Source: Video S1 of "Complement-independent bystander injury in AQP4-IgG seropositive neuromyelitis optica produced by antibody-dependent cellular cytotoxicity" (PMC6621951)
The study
In seropositive neuromyelitis optica, autoantibodies (AQP4-IgG) bind the water channel aquaporin-4 (AQP4) on astrocytes. The authors use cocultures and mice to study how antibody with complement, or antibody with leukocytes, affects AQP4-expressing cells and cells lacking AQP4.

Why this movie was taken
It is the live-imaging part of the complement experiments, done as a reference for the leukocyte experiments. CHO cells stably expressing human AQP4-M23 (CHO-AQP4) were loaded with CellTracker Green and plated with unlabelled CHO cells without AQP4 (CHO-null, labelled "CHO" in the frames). Grey is phase contrast; green marks CHO-AQP4 cells; red is ethidium homodimer-1, a dead-cell dye that fluoresces after entering injured cells. Single panel, 20x objective. A 30 min baseline with AQP4-IgG alone (10 µg/ml) is followed by 5% human complement, added at 30 min. The printed clock runs from 00:00 to 03:28, read as h:min, with about 2 min per frame. No scale bar is given.

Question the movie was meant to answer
Does either cell type change in shape or dye signal before or after complement is added, which cells, when, and where?

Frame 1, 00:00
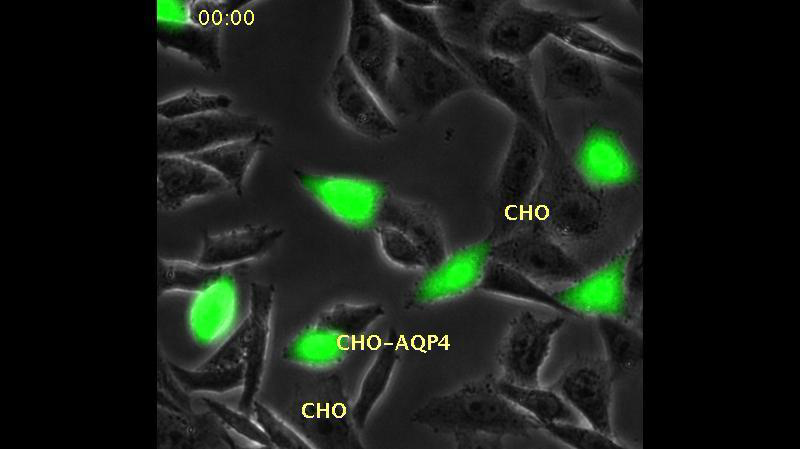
This coculture sets a few target cells among many that AQP4-IgG should not recognise. The CHO-AQP4 cells carry human AQP4-M23, a water channel isoform known from other work to cluster into orthogonal arrays in the plasma membrane. IgG bound to these arrays sits close enough together to engage C1q and start the classical pathway, which ends in membrane attack complex pores. CHO-null cells lack the antigen, so damage to them would have to come indirectly, for example from activated complement products diffusing from a neighbouring target. With antibody alone for 30 min, then complement, the experiment can separate the effect of binding from that of complement, and the mixed culture shows whether injury stays with the target cells.

At the start of the antibody-alone period, both populations look healthy. Seven CHO-AQP4 cells, one cut by the field edge, retain CellTracker, a cytosolic dye, which argues for intact membranes, and no cell shows ethidium homodimer-1 signal. Most cells of both types are spread, spindle-shaped or polygonal, as adherent CHO cells normally are, although a few CHO-AQP4 cells are more compact. Several CHO-AQP4 cells touch CHO-null cells, while other CHO-null cells lie farther off, so any dependence on distance could be seen. Antibody binding itself is not visible here.

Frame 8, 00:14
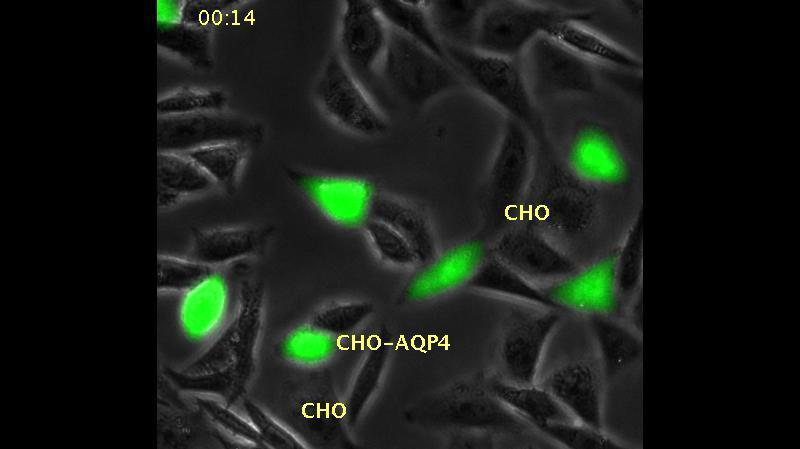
Antibody alone has not visibly injured either population after 14 min. All seven CHO-AQP4 cells keep their CellTracker, and no cell has taken up ethidium homodimer-1, so there is no sign of plasma membranes being breached. AQP4-IgG has probably begun to bind the M23 arrays, but without added complement there should be nothing to assemble membrane attack complexes.

The cells remain attached and make only small changes at their edges. The labelled CHO-AQP4 cell draws in slightly and looks rounder, while several CHO-null cells, including its neighbour, also have smoother outlines. Because both types change, and a slight focus shift may blur fine protrusions, this is more likely ordinary edge remodelling than a response to antibody. The shared displacement of the cells is field drift, not migration. So far the baseline supports treating binding alone as harmless on this timescale, with 16 min still to run before complement.

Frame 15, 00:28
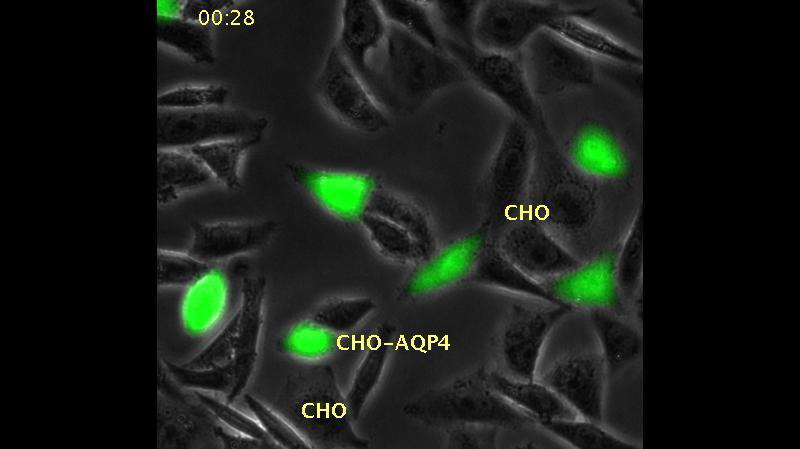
Nearly the whole antibody-only period has passed without visible injury to either population. All seven CHO-AQP4 cells still hold CellTracker, no cell of either type shows ethidium homodimer-1, and none has swollen, blebbed or detached. CellTracker does fade by about a fifth to a third in four of the targets. With no complement present and no dye entry, this is probably bleaching, and it sets the rate against which later dye loss must be judged. At 10 µg/ml, AQP4-IgG has probably bound much of the surface AQP4-M23 by now, although the frames cannot show this. Antibody-driven AQP4 internalization has been reported in CHO and other transfected cells, with disagreement over whether M23 is taken up (PMC5613303); a cytosolic dye would not reveal it.

The fine edge spikes and the labelled CHO-AQP4 cell's tapered tip fade and return together with those of CHO-null cells, so the smoother, rounder outlines noted at 00:14 were mostly a focus effect rather than edge remodelling. The cells otherwise keep their shapes and contacts. Complement is due in about 2 min, and each cell now serves as its own uninjured control for that step.

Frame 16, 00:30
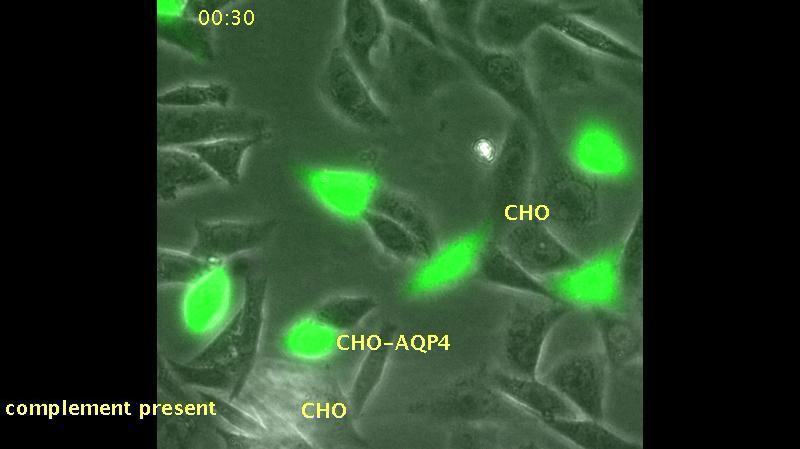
Complement has just reached cells that have had 30 min to bind AQP4-IgG, so the classical pathway can now start on the CHO-AQP4 surface. C1q probably begins to engage the clustered IgG within minutes, but there is no clear sign of injury yet. No cell of either type shows ethidium homodimer-1, and all seven CHO-AQP4 cells retain CellTracker and stay attached, with no obvious swelling or blebs. The antibody-only baseline therefore ends without visible lysis.

The CellTracker channel brightens at once over cell-free areas, CHO-null cells and CHO-AQP4 cells alike. Dye leaking from targets should dim them, so serum fluorescence or a changed display setting is more likely. This may also explain the faint signal now seen in the cell beside the cut-off CHO-AQP4 cell, which could be weakly loaded. Hazy material hides part of the lower labelled CHO-null cell, so its shape cannot be judged here.

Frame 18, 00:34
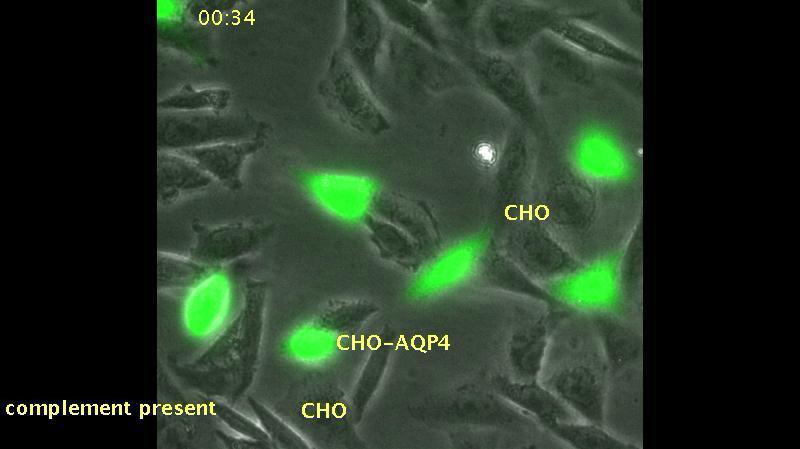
Four minutes into complement, the CHO-AQP4 cells have not visibly lysed. All seven keep CellTracker, no cell of either type shows ethidium homodimer-1, and the targets hold their shapes without clear swelling or blebs. C1q binding and C3 deposition may already be under way on their surfaces, but any pores are too few, or too quickly removed, to admit the dye.

The visible change is in CHO-null cells, whose edges become scalloped and folded, both in the pair touching the central CHO-AQP4 cells and in cells farther off. This probably reflects membrane ruffling driven by growth factors or lipids in the complement serum. Its wide spread argues against bystander attack, though focus may exaggerate it, and CellTracker glare hides similar ruffles on targets.

The haze over the lower labelled CHO-null cell cleared within 2 min, so it probably came from the addition. The general CellTracker-channel rise is also fading, while the cell beside the cut-off target stays faintly labelled, supporting weak loading.

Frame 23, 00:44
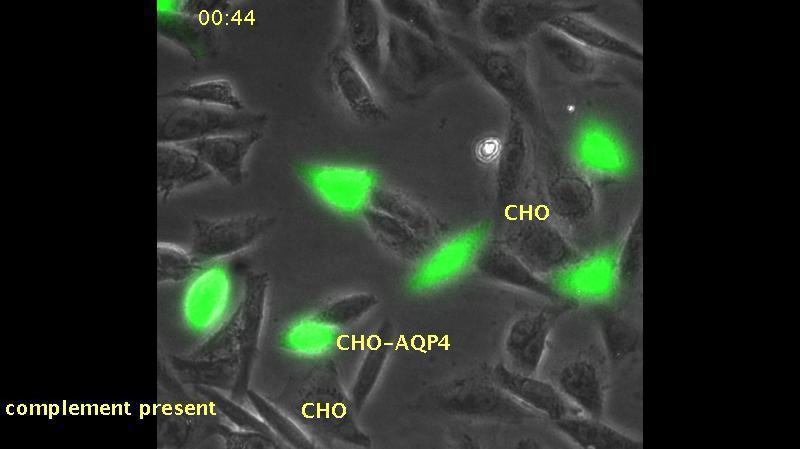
Fourteen minutes into complement, the CHO-AQP4 cells still withstand whatever attack has begun. All seven hold CellTracker and their shapes, and no cell of either type shows ethidium homodimer-1. Complement deposition is probably under way but cannot be seen here. The delay could reflect slow cascade build-up at 5% complement, or cells shedding and internalizing early pores. These frames do not separate the two.

The CHO-null cells have meanwhile calmed. The pair between the two central targets loses its broad folded margin by about 00:38, leaving a narrower outline with a finely ragged edge, and CHO-null cells far from targets also become smoother. A brief response that subsides while complement remains, regardless of distance from targets, fits transient serum-induced ruffling better than progressive bystander injury, although focus may contribute.

The general CellTracker-channel rise has nearly faded without target loss, again arguing against dye leakage. The faintly labelled cell remains faint.

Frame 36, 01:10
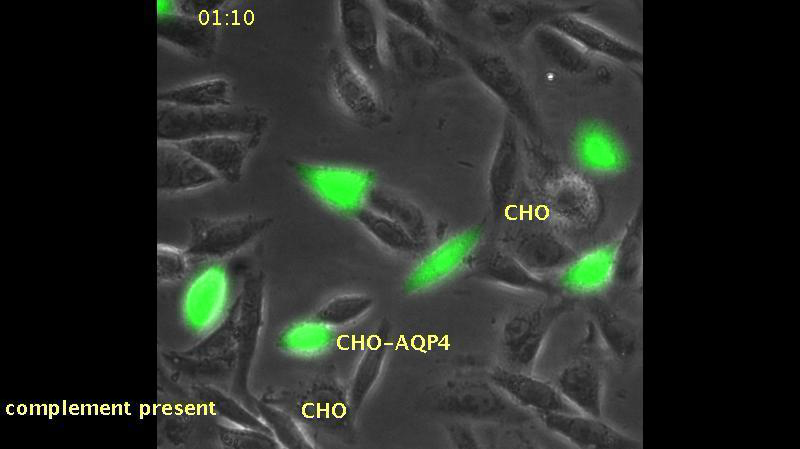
Forty minutes into complement, the CHO-AQP4 cells have still not visibly lysed. All seven keep CellTracker, and no cell of either type takes up ethidium homodimer-1. The target at the right, below the labelled CHO-null group, gradually becomes more compact as its broad side draws in, mostly by 01:02. The CellTracker outlines of the upper-right and spindle-shaped central targets also narrow. Mild retraction could be an early effect of sublytic attack, but slight dye loss, bleaching or fading of background glare would also shrink these saturated outlines.

One flat CHO-null cell between the two right-hand targets develops phase-bright granules around its nucleus from about 00:48, which persist. These are probably vesicles or vacuoles from uptake or stress. A bystander effect is possible, but other CHO-null cells touching targets lack the change, and this cell stays attached and ethidium-negative.

The faint signal beside the cut-off target is no longer evident, so weak loading is less certain than I suggested.

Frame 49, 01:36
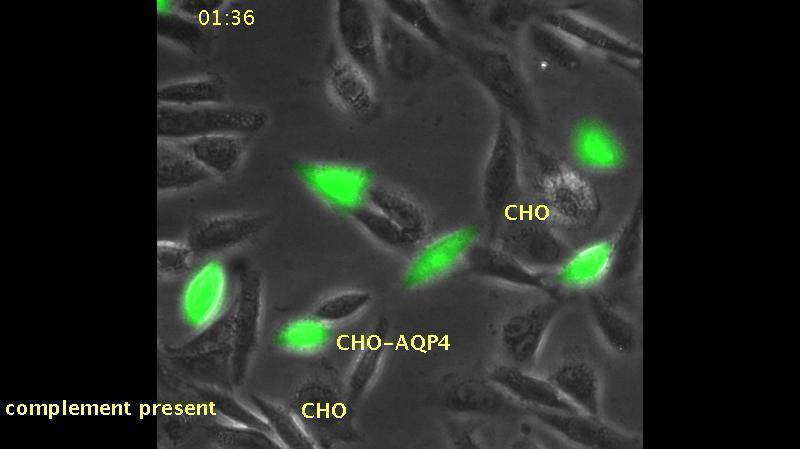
Sixty-six minutes into complement, the CHO-AQP4 cells still show no overt lysis. All seven retain CellTracker, and no cell of either type shows ethidium homodimer-1. The lower right-hand target tapers further into a compact lens with a phase-bright margin, which supports real retraction and thickening there rather than a shrinking fluorescence outline alone. Sublytic complement pores could drive this through calcium entry and cortical contraction, but ordinary shape change remains possible.

The spindle-shaped central target dims by about a tenth while keeping its length, and a brighter centre emerges, probably the thicker region around the nucleus. The upper-right target fades just as much, and similar fading already ran through the antibody-only period, so bleaching explains it better than leakage through pores. Its earlier narrowing is probably mostly dye fading too.

The granular CHO-null cell stays attached and ethidium-negative. A second CHO-null cell, near the top and touching no target, also draws in and gains a phase-bright rim and coarse granules around its nucleus. The change is therefore neither limited to one cell nor to cells beside targets, so serum or culture stress must be considered as well as bystander attack. The CHO-null cells touching other targets remain intact.

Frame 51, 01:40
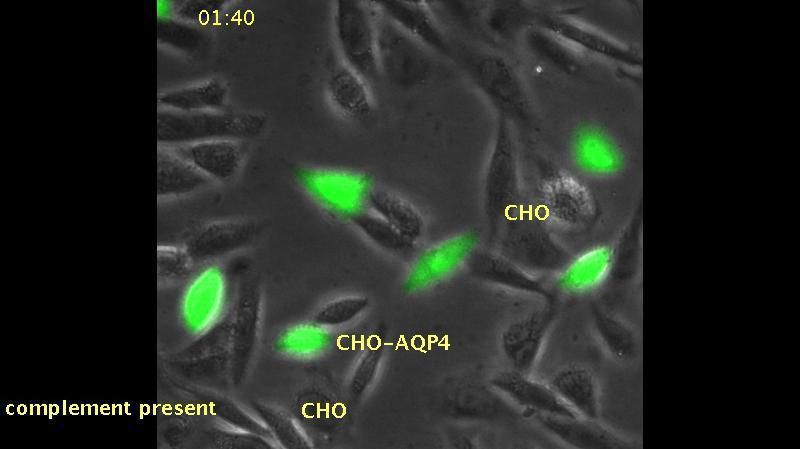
Seventy minutes into complement, neither population visibly changes over these 4 min. All seven CHO-AQP4 cells keep CellTracker and stay attached, and no cell of either type shows ethidium homodimer-1. If membrane attack pores are forming, they remain too few or too short-lived to admit the dye. In a related assay, 60 min with AQP4-IgG and 5% human complement was enough to kill CHO-AQP4 cells (PMC8578624), so these targets are slow to respond, although antibody and conditions may differ. Attack held below the lytic threshold and a cascade still building up both remain possible.

The lower right-hand target holds its compact lens shape without rounding up, so its retraction has paused or become too slow to see here. The dimmer spindle-shaped target keeps its length and its brighter centre with no abrupt loss of dye, which argues against sudden rupture; its slow fading is shared by other targets and is probably bleaching. The labelled CHO-AQP4 cell has a finely scalloped upper margin, already present at 01:36, so it is not a new sign of blebbing.

The granular CHO-null cell is also unchanged, and the CHO-null cells touching targets remain intact.

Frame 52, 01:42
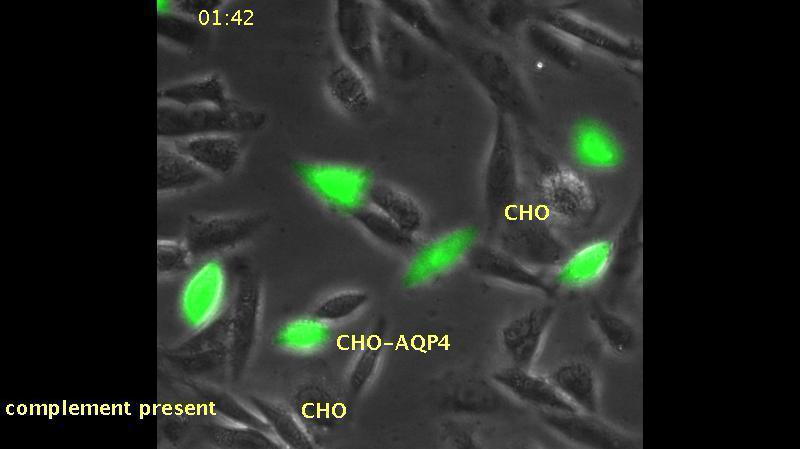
Seventy-two minutes into complement, neither population shows a new response over these 2 min. All seven CHO-AQP4 cells keep CellTracker and stay attached, no cell of either type shows ethidium homodimer-1, and no target swells or rounds up. Any complement attack on the targets therefore remains below the level that opens the membrane to the dead-cell dye, although C3 deposition or a few short-lived pores could be present unseen.

The whole field shifts together, targets and CHO-null cells alike, so this is stage drift rather than migration or contraction. The spindle-shaped target keeps its length and reduced CellTracker signal with no further clear loss, so its fading is slow at most, again unlike sudden rupture. The CHO-null cells touching the central and labelled targets hold their outlines, and the granular cell stays attached and ethidium-negative, giving no sign of bystander injury.

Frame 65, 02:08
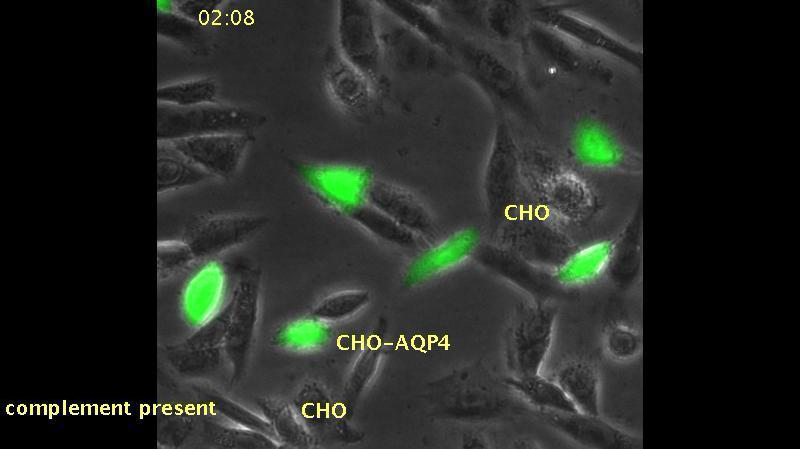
Ninety-eight minutes into complement, the CHO-AQP4 cells still resist lysis: all seven keep CellTracker, and no cell of either type shows ethidium homodimer-1. The spindle-shaped target dims further but keeps its length. The two right-hand targets dim at the same time, so bleaching and the sharper focus at 02:08 explain this better than pores in one cell.

The clearest response is in a CHO-null cell below the lower right-hand target and not visibly touching it. Its tapered body draws in by about 01:56, becomes nearly spherical by 02:02 to 02:04 and stays round and ethidium-negative. This is probably entry into mitosis, when adherent cells round up under cortical tension, although no chromosomes or division are visible, so early detachment or injury remains possible.

The CHO-null cell linking the spindle-shaped and lower right-hand targets broadens toward the latter by about 01:56 and stays attached, so spreading continues even beside targets. The granular cell persists without lysis. Finer edge fibres on both cell types at 02:08 probably reflect sharper focus rather than a sudden shared retraction.

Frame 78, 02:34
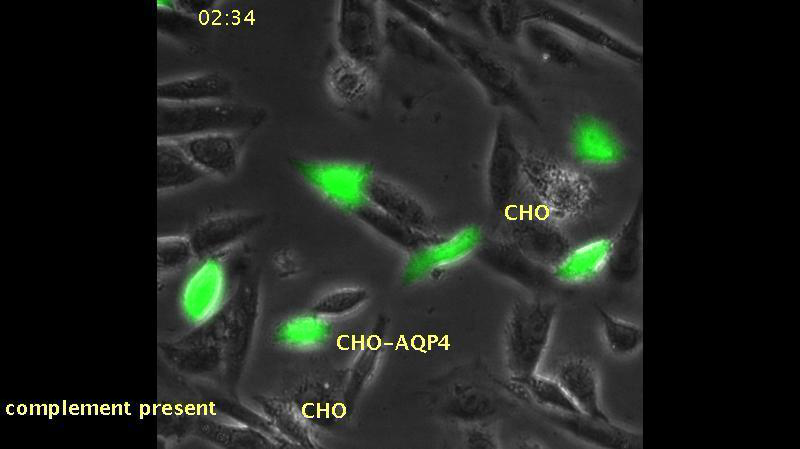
A little over two hours into complement, the CHO-AQP4 cells still keep their membranes closed to ethidium homodimer-1. Six retain CellTracker in clear view, and so does the corner of the seventh that drift has left in the field. The spindle-shaped target bends slightly while its CHO-null neighbour stays in contact, so it remains attached and pliable without swelling. Any pores are still below the lytic threshold or being removed.

The rounded CHO-null cell below the lower right-hand target tapers again from about 02:12 to 02:16 and then re-spreads, with no second daughter visible. This makes my mitosis reading less likely; transient contraction fits better, and lasting injury is unlikely.

The granular CHO-null cell's perinuclear ring broadens into a coarser patch, mostly from 02:26, probably as vesicles accumulate or spread. The CHO-null cell near the top, already compact and granular, rounds further without touching a target. A slender CHO-null cell just beside the lower CHO label, in the bundle at the field edge, also becomes coarsely granular by about 02:22. All three stay ethidium-negative, which suggests stress or uptake without lysis and without needing target contact. The clumps drifting past the left-hand target match no lost cell.

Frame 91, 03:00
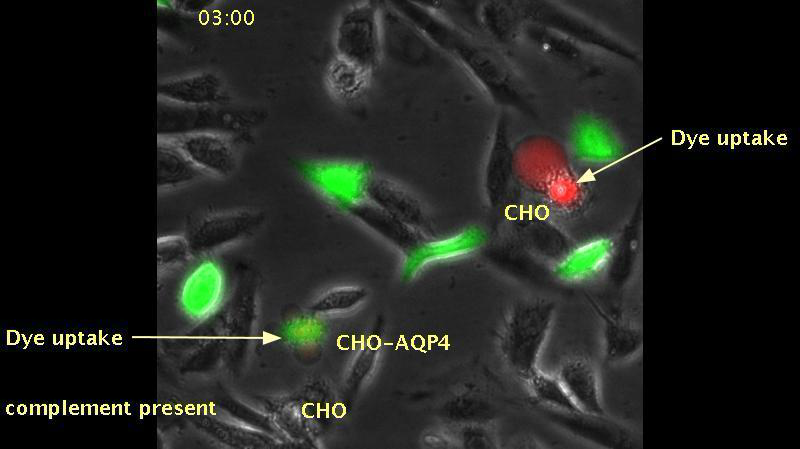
Some cells of each type now cross the lytic threshold, and a CHO-null cell goes first. The granular CHO-null cell between the two right-hand targets throws out smooth blebs by 02:36, as swollen membrane lifts off its cortex. Ethidium homodimer-1 appears at its centre only 4-6 min later, faintly at 02:40 and clearly by 02:42, then rises steeply for about 15 min and is still rising at 03:00. It is strongest in the presumed nucleus, where DNA binds the dye. One bleb balloons and fills more weakly, probably with leaked nucleic acid. I underrated its earlier granularity, which now looks like a prelude to lysis.

The labelled CHO-AQP4 cell follows about 20 min later. Its outline turns mottled and a small bleb forms at 02:54, it loses about two-fifths of its CellTracker signal by 03:00, and ethidium appears at 02:58 to 03:00. Cytosolic dye therefore starts to leave before ethidium becomes visible, which fits membrane attack pores that enlarge or multiply into rupture.

Because the CHO-null cell lacks AQP4, complement complexes diffusing from nearby targets could have killed it, even with those targets unlysed. Antigen-independent complement attack remains possible: human complement alone kills some rodent neural cells through cross-reactive antibodies (PMC5134246). The other targets and the CHO-null cells touching them stay ethidium-negative, so susceptibility varies.

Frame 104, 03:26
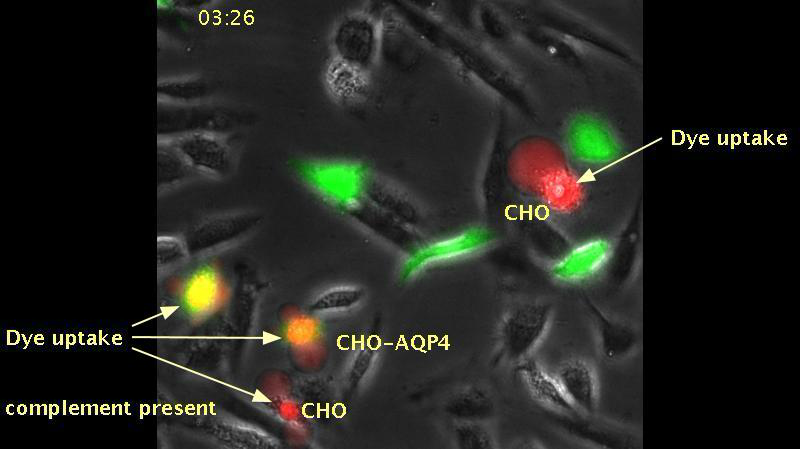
Lysis spreads to another cell of each type, almost three hours into complement. The labelled CHO-AQP4 cell fills with ethidium homodimer-1 by 03:08-03:12, most strongly in its presumed nucleus, while its blebs enlarge and take up a weaker signal. The left-hand target loses its smooth outline at 03:08, becomes mottled and ragged by 03:10, and is ethidium-positive by 03:14. It keeps much of its CellTracker, probably because some dye is bound to cell protein.

The slender CHO-null cell beside the lower CHO label, already coarsely granular, blebs at 03:08 and shows ethidium by 03:12-03:14. As in the first two deaths, blebbing comes about 4-6 min before visible ethidium, and granules again precede lysis in a CHO-null cell. The flat CHO-null cell lying under that label stays ethidium-negative, as does the granular cell near the top.

Two targets and two CHO-null cells have now taken up dye. The second CHO-null death lies near a lysed target, which fits diffusing complement complexes, yet the flat cell closer to that target and the slender CHO-null cell touching it both survive. Proximity is therefore not sufficient, and without an antibody-free control, general serum toxicity remains possible. The other five targets, one visible only as a corner, stay ethidium-negative, perhaps reflecting differences in AQP4 level or pore removal.

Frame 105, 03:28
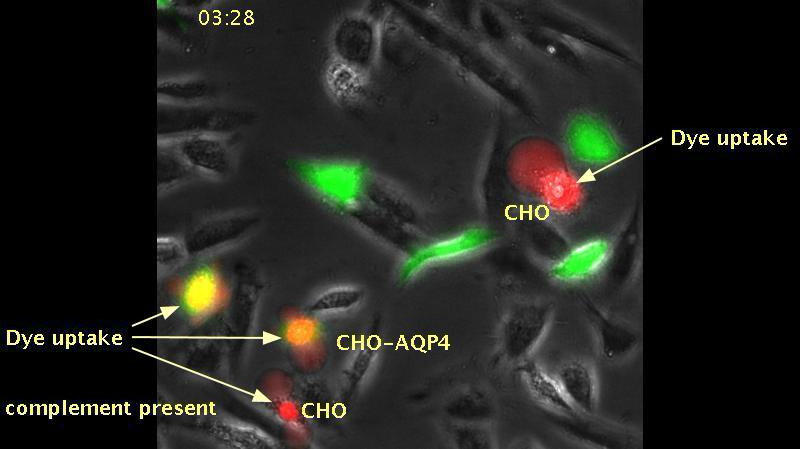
No further cell lyses over these last 2 min, almost three hours into complement. The two lysed CHO-AQP4 cells and two lysed CHO-null cells stay ethidium homodimer-1-positive with blebs still attached. The signal in the left-hand target and the earlier lysed cells has nearly levelled off, while the slender CHO-null cell is still filling. Their membranes remain permeable, but the cell bodies have not broken apart. Both dead targets still hold some CellTracker, about half the pre-lysis signal in the labelled one and more in the other, probably bound to protein.

The other five targets keep CellTracker without ethidium uptake, although drift leaves only a corner of one to judge, and the slender CHO-null cell touching the labelled dead target also survives. The first CHO-null cell to die sits between two targets that never visibly lyse, so a lysed neighbour is not required. Complement products released from intact, antibody-coated targets could explain this, but so could general serum toxicity. The movie shows late injury in both cell types after complement, without proving the bystander route.

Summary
AQP4-IgG bound to clustered AQP4-M23 can recruit C1q and trigger membrane attack pores on CHO-AQP4 cells. CHO-null cells lack the antigen, so they could be hit only by diffusing complement products or an antigen-independent attack. None of these molecular steps is visible here.

During 30 min of antibody alone, both cell types kept their membranes closed. After complement, CHO-null edges ruffled briefly (00:34, calmer by 00:44). CHO-null cells then turned granular one by one: between the two right-hand targets from about 00:48, near the top by 01:36, and beside the lower CHO label by about 02:22. Targets faded slowly, probably by bleaching, but no cell took up ethidium homodimer-1 for about 2 h. The first granular CHO-null cell lysed first, blebbing by 02:36 and ethidium-positive at 02:40-02:42. The labelled CHO-AQP4 cell broke down from 02:54 to 03:00. The left-hand target and the slender CHO-null cell beside the lower label blebbed or turned ragged at 03:08 and were ethidium-positive by 03:14. At 03:28, two cells of each type were dead, while five targets (one seen only as a corner) and many CHO-null cells still excluded the dye.

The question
Yes. Both cell types change, but lysis comes only late after complement. Frames 00:00-00:28 show no injury with antibody alone. Ethidium enters a CHO-null cell between the two right-hand targets (02:42), then the labelled CHO-AQP4 cell (03:00), then the left-hand target and the slender CHO-null cell beside the lower label (by 03:14), each about 4-6 min after blebbing or loss of its smooth outline. Frame 03:28 shows all four; the flat CHO-null cell under the lower label survives.

The movie answers which cells, when and where clearly, for this one field. It answers the cause only partly: killing of AQP4-lacking cells fits bystander complement injury, but no control without antibody or targets excludes serum toxicity. In a related 60 min assay AQP4-IgG was not cytotoxic to cells lacking AQP4 (PMC8578624), whereas human complement alone killed mouse neurons and oligodendrocytes over 4 h through cross-reactive antibodies (PMC5134246).

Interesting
1. Granules preceded lysis in both dead CHO-null cells, by almost 2 h in the first and about 50 min in the second; a granular cell near the top, far from targets, survived. They may be vesicles from pore removal or stress. The sequence is clear, the cause uncertain. Test: LAMP1 and C5b-9 imaging, with C6-depleted serum.

2. A CHO-null cell died before any target, and five targets survived. Targets may vary in surface AQP4 or pore removal, and hamster regulators such as CD59 may poorly restrain human complement on both types. Order and survival are clear; the explanation is a guess, from few cells. Test: measure surface AQP4 and C5b-9 per cell, express human CD59 in CHO-null cells only, and use control IgG.

3. The spindle-shaped target bent and the lower right-hand target became compact, without ethidium uptake. Their dimming is not evidence of pores, since targets also faded before complement. Sublytic pores could drive the shape changes through calcium, but ordinary motility could too; confidence is low. Test: calcium imaging with heat-inactivated complement and antibody-free controls.

